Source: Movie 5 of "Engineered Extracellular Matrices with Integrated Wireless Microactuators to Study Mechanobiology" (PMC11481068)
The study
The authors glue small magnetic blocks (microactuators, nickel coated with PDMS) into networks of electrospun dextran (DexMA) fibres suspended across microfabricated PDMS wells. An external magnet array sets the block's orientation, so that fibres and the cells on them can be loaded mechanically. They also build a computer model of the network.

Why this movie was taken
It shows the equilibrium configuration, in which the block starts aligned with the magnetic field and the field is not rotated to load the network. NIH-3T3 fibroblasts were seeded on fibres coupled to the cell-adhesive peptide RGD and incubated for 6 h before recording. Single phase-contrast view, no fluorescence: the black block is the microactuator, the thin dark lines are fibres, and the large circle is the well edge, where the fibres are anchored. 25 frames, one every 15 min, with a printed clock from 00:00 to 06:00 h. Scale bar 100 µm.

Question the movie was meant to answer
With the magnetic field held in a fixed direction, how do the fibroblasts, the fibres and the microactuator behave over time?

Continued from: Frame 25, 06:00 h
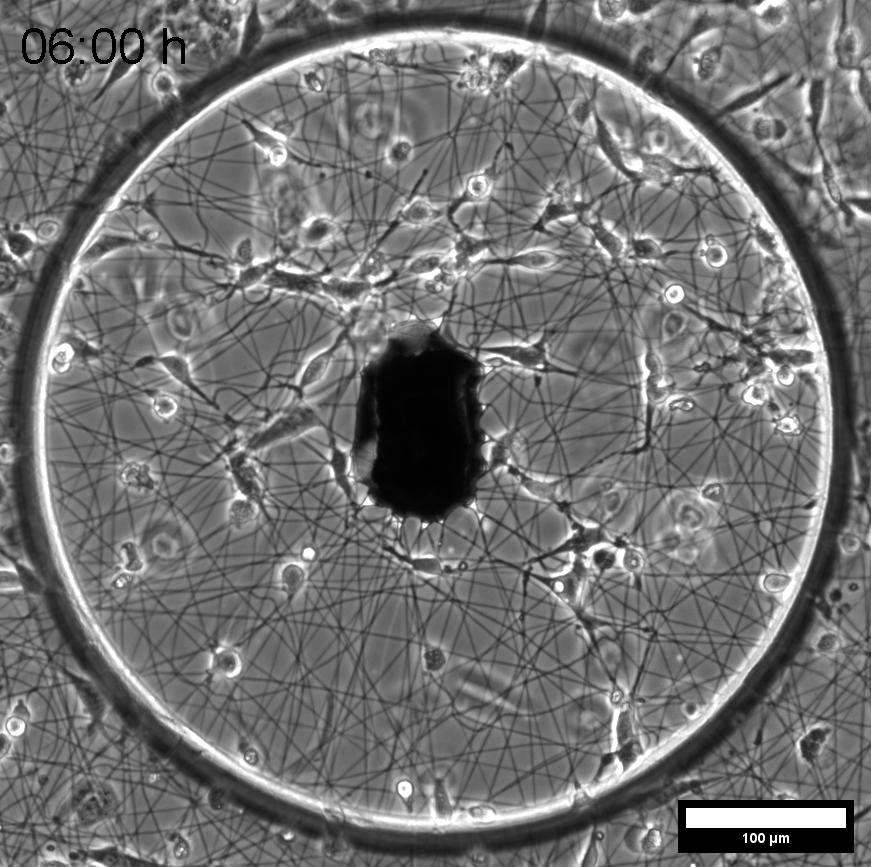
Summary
NIH-3T3 fibroblasts grip RGD on suspended dextran fibres, and their contraction can travel through the fibres to the rim and the microactuator. Six hours after seeding, at 00:00, many cells are already elongated and fibres converge in a knot above the block. Late spreaders join over the next hours, while other cells shorten, round up or let go.

Each change probably shifts the force balance. The block moves right and up by 00:45, mainly left and down from 01:15 to 02:30, and back right from 02:45 to 03:00. It rises, then drops about 8 µm by 03:45 as the upper knot disperses. From then to 05:30 it climbs about 25 µm toward the upper network, with brief reversals, as the knot re-forms; this includes the largest step, about 9.5 µm up and left by 04:30. It then falls back and shifts right by 06:00. Steps between frames range from almost nothing to 9.5 µm, typically about 5 µm; the block strays up to about 18 µm and ends about 10 µm from its start. The sparse lower network is less rearranged but not uncoupled: fibres just below the block follow about 80% of its motion, and those farther away about a third to a half.

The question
Partly answered. With the field fixed, fibroblasts keep spreading, shortening and forming transient chains; fibres bunch, buckle and open into pores; and the microactuator wanders in reversing steps while its axis stays within about 1°. Comparing 00:00, 03:00, 04:30, 05:30 and 06:00 shows this, with the rim as a fixed reference. The knot's break-up at 03:30-03:45, and the contraction and then rounding of cells just above the block at 05:15-05:45, best link cell reorganisation to block motion. "Equilibrium" therefore describes the block's orientation, not a mechanically quiet network. In the paper's Movie 6 the block had turned by nearly 80° by 00:15, then kept its new direction within about 5° while cells were present and its position still wandered by up to about 11 µm per 15 min. This supports orientation being held more tightly than position. The nearly cell-free network in Movie 2 lasts only 19 s, so it is no control for hours of drift. Without a cell-free or field-off recording over hours, or a force measurement, the movie cannot prove that cells cause the motion or that the field prevents rotation.

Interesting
1. The knot disperses by 03:45 and re-forms by 04:00-04:30, suggesting that gathering depends partly on active tension. Moderate confidence. In aligned, deformable DexMA matrices, NIH-3T3 cells stretch fibres until adhesions fail and the matrix recoils, and blebbistatin abolishes this (PMC6414652); yet endothelial networks left DexMA fibres permanently reorganised after cell lysis (PMC6327038). Add blebbistatin or lyse the cells here, and see how far labelled fibres and the block recoil.

2. Cells align end to end into chains. One from the block's lower right to the rim is present at 02:45-03:15, 04:00-04:15 and again by 06:00, but the block moves right, up or down during these periods. Chains might sum the pull of several cells or merely mark loaded strands. Low confidence that any one chain steers the block. Cut single chains with a laser and measure block recoil, and use cadherin or adhesion markers to ask whether cells join directly or only through fibres.

3. Some elongated cells round up again, as in the upper left by 02:00 and 03:00. This could be mitosis, detachment or death, each locally unloading fibres. The rounding is clear; its cause is uncertain. Nuclear and death reporters, with faster imaging, would separate these and show whether unloading precedes block movement.

